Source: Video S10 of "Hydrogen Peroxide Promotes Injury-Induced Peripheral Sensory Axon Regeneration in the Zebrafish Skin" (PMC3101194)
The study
The authors injure the tail fin of anaesthetised zebrafish larvae by cutting off its tip, by severing single axons with a laser or by ablating skin cells. They film the peripheral axons of Rohon-Beard (RB) touch-sensing neurons, which branch within the skin, and test what hydrogen peroxide does in their response.

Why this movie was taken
Hydrogen peroxide is also known to act on immune cells at wounds. This larva is a homozygous cloche mutant, which lacks blood cells; the text cites the movie for amputated fins. RB axons are fluorescent (shown white); the paper uses GFP reporters, but the exact one here is not stated. Single panel, opening with a title card. Confocal maximum projections; by the general methods, one stack every 30 min for 12 h, 78-90 h post-fertilization (hpf). Red lines labelled "Trajectories" are traced paths of axon tips. No scale bar is visible in the frames supplied.

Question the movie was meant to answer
How do sensory axons in the injured fin behave over 12 h in a larva without blood cells?

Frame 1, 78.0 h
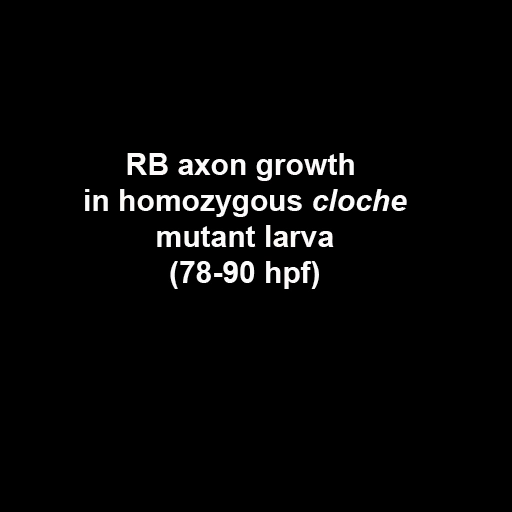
Rohon-Beard neurons are the touch sensors of the larval zebrafish. Their cell bodies lie in the dorsal spinal cord, and each sends a peripheral axon into the skin, where it branches as bare endings among the cells of the two-layered epidermis. By about three days such arbors have normally passed their main phase of outgrowth, and earlier work shows that they repel one another and grow back only poorly after being severed in intact skin.

Amputating the fin tip cuts axons and wounds the keratinocytes around them. In other zebrafish work, wounded epithelium makes hydrogen peroxide through the oxidase Duox1, and this helps draw leukocytes to the wound. Any axon response could therefore come from skin signals acting on the neurons fairly directly, or from factors released by arriving immune cells. The cloche mutation tests the second route, because it blocks formation of blood cells; it also removes most endothelium, so circulation is lost too. Axon growth that persists here would argue that leukocytes are not required, but would not by itself identify peroxide as the signal.

The neurons' state cannot yet be judged: this frame is only the title card, giving the genotype and the 78-90 hpf window, with no axon or wound edge visible.

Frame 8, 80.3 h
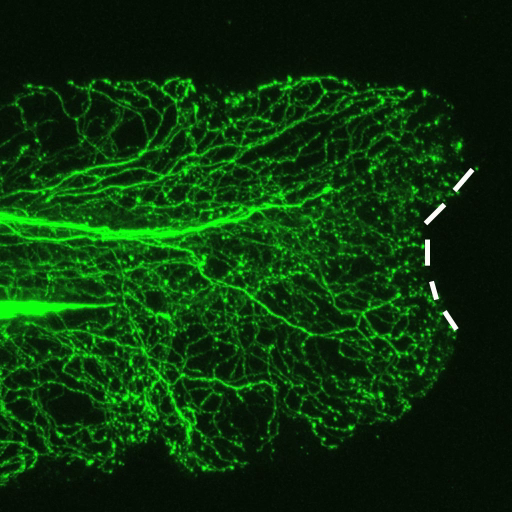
The RB neurons have innervated the fin skin densely in this blood-less mutant, so blood cells and circulation are not needed to build the arbor. Thick axon bundles run tailward and split into finer branches that reach the fin margins. The very bright tapered structure nearer the body is probably the end of the spinal cord.

The dashed line seems to mark the amputation edge, an indentation in the tail end. Axons still occupy the skin right up to it, but there the labelling is mostly beads and short pieces, while longer continuous branches persist farther from the cut. The beads could be debris from severed or damaged axons, or swellings along thin living endings; their presence elsewhere in the fin makes degeneration uncertain. Because the projection may superimpose both faces of the fin, apparent crossings need not be contacts.

This is the first view of the tissue, so growth or retraction cannot yet be judged.

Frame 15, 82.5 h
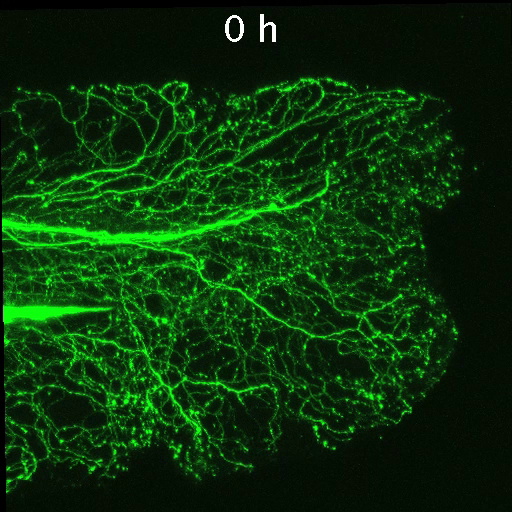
The RB arbors are being remodelled at a few endings while their main trunks hold still. The thick bundles and major branch points keep their positions, but the large dorsal bundle, which ended bluntly in the earlier view, now ends in a short hook bending toward the dorsal fin. A tip extending from that end would explain this, and would place the earlier view before this one, although movement of the skin or a process entering the imaged depth could look similar. The fibres beside the spinal cord tip keep the same pattern in both views.

The clock reads 0 h, so the frame labels do not give elapsed time, and how long before 0 h the earlier view was taken is not stated.

Beads and short pieces still fill much of the fin beside the cut, especially dorsal to the notch. In the ventral lobe, by contrast, a mesh of connected branches, including a side branch of the large ventral axon, still reaches close to the edge. Those branches are probably near enough to sense wound signals, but no coordinated growth toward the wound is evident. This view gives the baseline for judging the response without blood cells.

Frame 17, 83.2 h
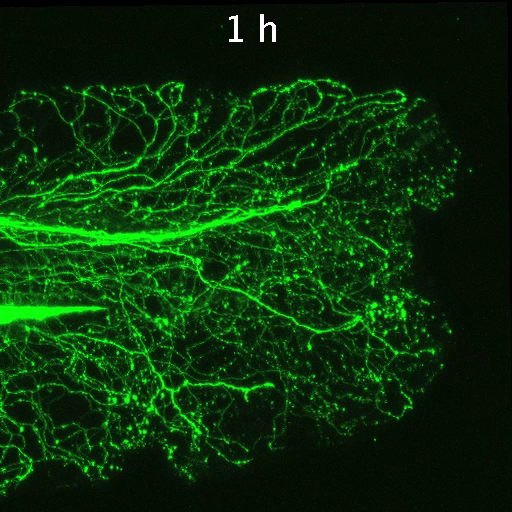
RB axon branches break down abruptly beside the wound while surviving axons begin to regrow. The ventral lobe's mesh is still largely connected in the second 0 h view, but half an hour later its continuous fibre has fallen by about two thirds. The side branch reaching toward the cut from the large ventral axon is now a cluster of bright beads, while its parent axon stays continuous up to the break. A pause followed by sudden, synchronous fragmentation is what Wallerian-like degeneration would look like, probably in pieces cut off from their cell bodies, and it strengthens the debris reading of at least some beads. Local injury-induced dieback remains possible. One forked axon in the ventral lobe survives amid the wreckage, with a branch reaching the skin at the wound edge, so it is probably still joined to a living neuron.

The hook on the dorsal bundle lengthens step by step and turns tailward, its end becoming thicker, which suggests an advancing tip. A ventral branch now ends in a thick, blunt tip; the thinner fibre it had seemed to join remains intact beside it, so the two may only have crossed.

Breakdown proceeds here without macrophages; in larval zebrafish skin, keratinocytes engulf nearly all axon debris (PMC10110399). One advancing tip does not yet show wound-directed growth.

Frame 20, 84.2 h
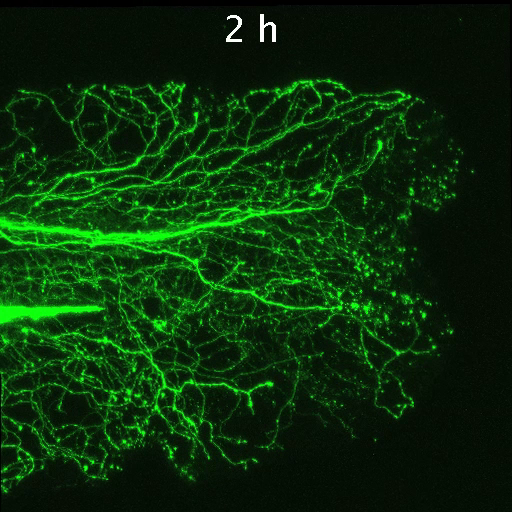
Severed RB fragments are being cleared from part of the fin while surviving axons grow into the damaged skin, both without blood cells. Over about one and a half hours, beads between the dorsal bundle and the dorsal-caudal margin fall in number by about a third and those in the ventral fin fade, leaving finer continuous fibres easier to see; beside the notch they hardly change. Keratinocytes probably engulf the debris, since macrophages should be absent; dispersal or fading of the GFP could contribute.

The advancing tip of the dorsal bundle's hook now reaches farther toward the dorsal-caudal margin with a bright, swollen end. A second swelling slides along the bundle to the bend, rounds it dorsally and then doubles back toward the body. This suggests another growth cone that uses established axons as its track and then leaves it. The blunt ventral branch lengthens a side sprout instead of its main tip.

The large ventral axon loses its bow and its thick end pulls back slightly from the debris cluster, as if an attachment had released under tension. So retraction and growth coexist, and the growth is not uniformly aimed at the cut.

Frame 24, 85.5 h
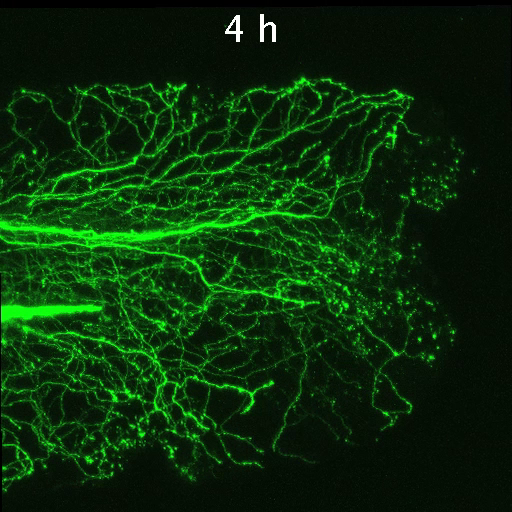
RB axons are recolonising the injured fin without blood cells, and fine branches lead the way rather than the thick trunks. Between the dorsal bundle and the large ventral axon, thin, roughly parallel fibres become denser and more continuous, fanning toward the notch. This is the clearest sign so far of growth toward the cut, although loss of debris could also unmask existing fibres. Near the ventral margin, a branch extends smoothly and then turns tailward.

The hook's growth cone advances early, then slows and frays, perhaps while sampling the skin or splitting. The second swelling never stops: it runs back toward the body until about 3 h on the clock, then makes a U-turn dorsally and heads tailward again, leaving a looped process behind it. Its guidance is therefore not purely wound-directed, yet it recovers a tailward course by itself.

The large ventral axon holds its end for most of the interval, then withdraws it abruptly within the last half hour. This late dieback, with beads persisting beside the cut, suggests that connected axons near the wound can still retract while others grow. The forked axon of the ventral lobe, whose stem ran close to that end, stays intact. Local skin cues or contact between axons could explain the difference; leukocytes should be absent.

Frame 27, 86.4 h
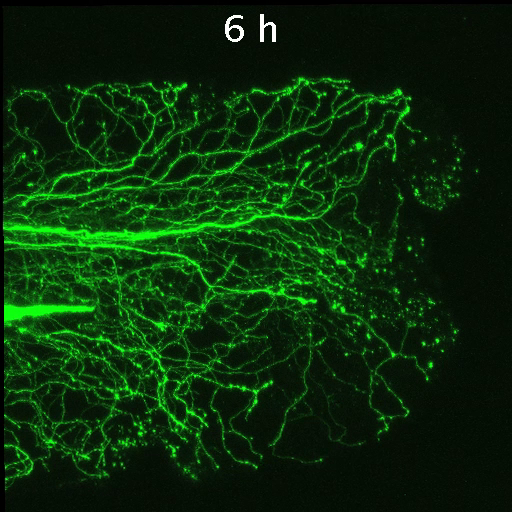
The RB axons are still growing six hours after the clock started, and endings at the wound edge are re-steered rather than newly arriving. The forked axon in the ventral lobe already had a branch beside the cut; its outer part breaks into beads, and a new tip grows from what remains, turning ventrally along the fin edge and away from the notch. Dorsal to the notch, a process first seen as a beaded strand becomes continuous and runs along the cut edge, ending in a bright, mobile tip. Near the ventral margin, another fine process lengthens tailward.

The hook's frayed end resolves into short branches, so the fraying was probably growth-cone splitting: one branch turns ventrally, while the other carries a swollen tip dorsally, almost to the dorsal-caudal margin. The second swelling hesitates, then advances dorsally and tailward on a trailing process, supporting its identity as a growth cone. A similar blunt-ended branch rises from the dorsal bundle.

The large ventral axon's thick end pulls back briefly, then recovers, so its dieback has not continued. In the lobe dorsal to the notch, debris stays in a tight cluster, perhaps held within skin cells. Wound-directed growth thus remains selective: leukocytes appear dispensable, but the signal remains unidentified.

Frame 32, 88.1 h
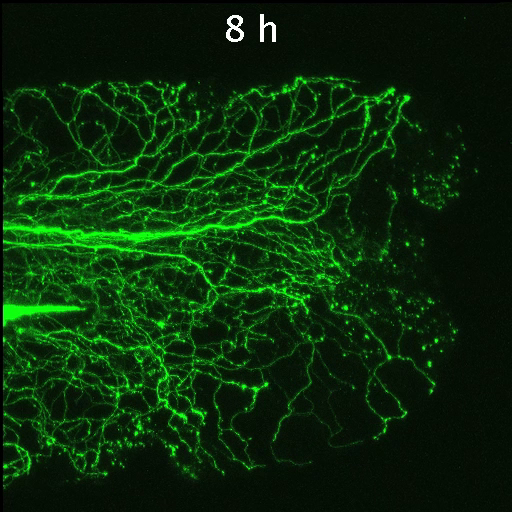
RB axons keep regrowing into the injured fin without blood cells, but their tips behave differently. The second dorsal growth cone continues toward the dorsal-caudal margin in ever smaller steps, stretches into a spindle and halts beside an established axon from about 7.5 h on the clock. Its trailing process stays continuous and now appears to join that axon's path. It may be following the axon, though the projection cannot show contact. The hook's own dorsal branch reaches the dorsal-caudal margin early in the interval and stops there. Along the ventral margin, a fine process lengthens until about 7 h and then withdraws much of that gain, so new growth is not always kept.

The large ventral axon's thick end first rounds into a club and curls, then pulls back slightly and breaks up into several thin, ventrally turned sprouts. This fits a retraction bulb reorganising its cytoskeleton into new growing tips, so the earlier dieback looks reversible.

Fibres fanning toward the notch become more continuous and converge at their ends, yet most still stop short of the beaded skin by the cut. In the ventral lobe, the wound-edge branch lengthens slightly, still heading ventrally along the margin. Debris also remains there, so its clearance without macrophages is incomplete.

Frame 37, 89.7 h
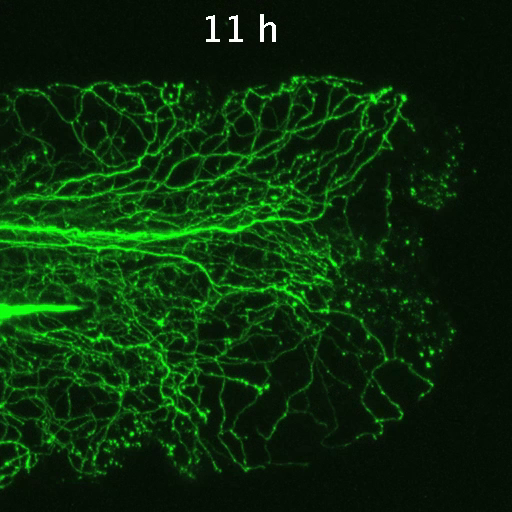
Regrowth in this blood-less larva now joins up axon paths more than it advances the front. The large ventral axon completes its recovery: its thin ventral sprouts consolidate and extend, mostly after about 9 h on the clock, and between 10 and 11 h a continuous path forms from its end into the wound-edge axon of the ventral lobe. That axon already had its own stem descending from the fanning fibres, so the sprout has probably grown up to a neighbour or sister branch. This supports the view that the dieback was reversible, although projection overlap is possible.

Near the ventral margin, fine processes lengthen across gaps to meet neighbouring branches, and the outermost lobe tip curls back along the margin. From the dorsal hook, the process that bends toward the notch persists and late in the interval sends out a second, tailward sprout. The axon along the notch edge lengthens dorsally, while tips at the dorsal-caudal margin barely move.

Many fanning fibres still stop short of the notch, and beads persist beside it. Remodelling late in the series thus continues without leukocytes, but not all of it is wound-directed.

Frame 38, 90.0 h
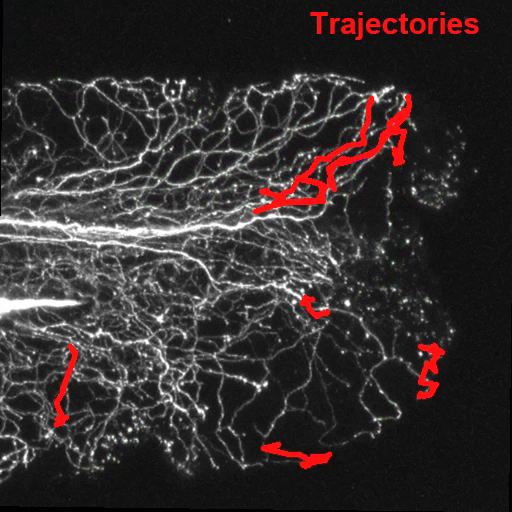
The RB axons show no clear new growth here. The arbor matches the 11 h view, and the traced paths instead summarise how selected tips moved during the series. The longest paths leave the dorsal bundle and run tailward to the dorsal-caudal margin, partly alongside established axons, which supports growth cones travelling along existing tracks. One ends in a ventral turn. The large ventral axon's path is short and hooked, as local dieback and resprouting would leave, while the ventral lobe tip zigzags beside the wound edge. A path nearer the body heads for the ventral margin, so not all growth aims at the cut.

Sensory axon growth after amputation therefore persists without blood cells, making leukocytes unlikely to be required. Skin signals such as peroxide remain plausible but untested here. The traces sample a few tips, omit the fanning fibres and carry no timing. Without an uncut or wild-type comparison, ordinary growth or a partial leukocyte contribution cannot be excluded.

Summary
Rohon-Beard neurons sense touch through bare axon endings that branch among skin cells. In this blood-less larva, the fin was already densely innervated at 0 h on the movie's clock. Beads filled much of the skin beside the cut, although the ventral lobe kept a connected mesh. Between 0.5 and 1 h that mesh, including a branch of the large ventral axon, fragmented abruptly, as expected if cut-off pieces degenerate. Debris then faded from much of the fin, probably into skin cells. Surviving axons meanwhile put out tips: a sprout from the dorsal bundle reached the dorsal-caudal margin by about 6.5 h, fine fibres fanned toward the notch, and from about 5 h a continuous process ran along the notch edge. One ventral-lobe axon survived beside the wound throughout and re-steered its tip along the fin edge. The large ventral axon pulled back between 4 and 4.5 h, broke into thin sprouts by 8 h, then seemed to join that axon's path between 10 and 11 h. Trunks mostly held their places while endings degenerated, grew, paused or withdrew. Some beaded skin beside the cut remained sparsely innervated.

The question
The movie answers this partly. Without blood cells, axons in the injured fin still grow, branch and extend tailward over 11 to 12 h, alongside degeneration and local dieback. The 0, 4 and 8 h frames show this best, and the final traces summarise selected tips. In the paper's wild-type movies, amputated fins also send long new branches toward the cut, whereas tips in an uninjured fin move only short distances, so the growth here looks like an injury response. Leukocytes are therefore unlikely to be required, provided the mutant truly lacks them; one weak cloche allele regains some definitive blood cells (PMC3223178). Direction is less clear: some fibres head for the notch, but others run to the fin margins and many stop short. With no uncut mutant or cut wild-type sibling, the movie cannot show how much growth the injury causes, exclude a partial leukocyte contribution or test peroxide.

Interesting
1. Debris thins in much of the fin by 4 h but persists beside the notch through 11 h. In the paper's wild-type amputation most clears within about 2 h, although a few beads also remain. Larval keratinocytes engulf nearly all skin axon debris (PMC10110399), yet lateral-line debris lingers without leukocytes (PMC3780720). Wounded keratinocytes may digest it poorly, or missing leukocytes may slow its removal; with one larva each and different wounds, this is a guess. Labelling keratinocyte membranes and lysosomes, with and without macrophages, would test it.

2. The large ventral axon retracts, then resprouts from its blunt end. Dieback may be a reversible state in which a retraction bulb rebuilds its cytoskeleton. I am fairly confident of the sequence, less so that one axon made every sprout. Single-axon labelling with a microtubule plus-end marker would test it.

3. Several tips travel beside established axons, although these arbors are known to repel one another, and trigeminal axons cut at this age avoid their former skin even in cloche mutants (PMC2805760). Injury may weaken repulsion, or the tips may be following sister branches. Confidence is low, because projections hide depth. Two-colour labelling of neighbouring neurons, imaged in three dimensions in cut and uncut fins, would separate these.

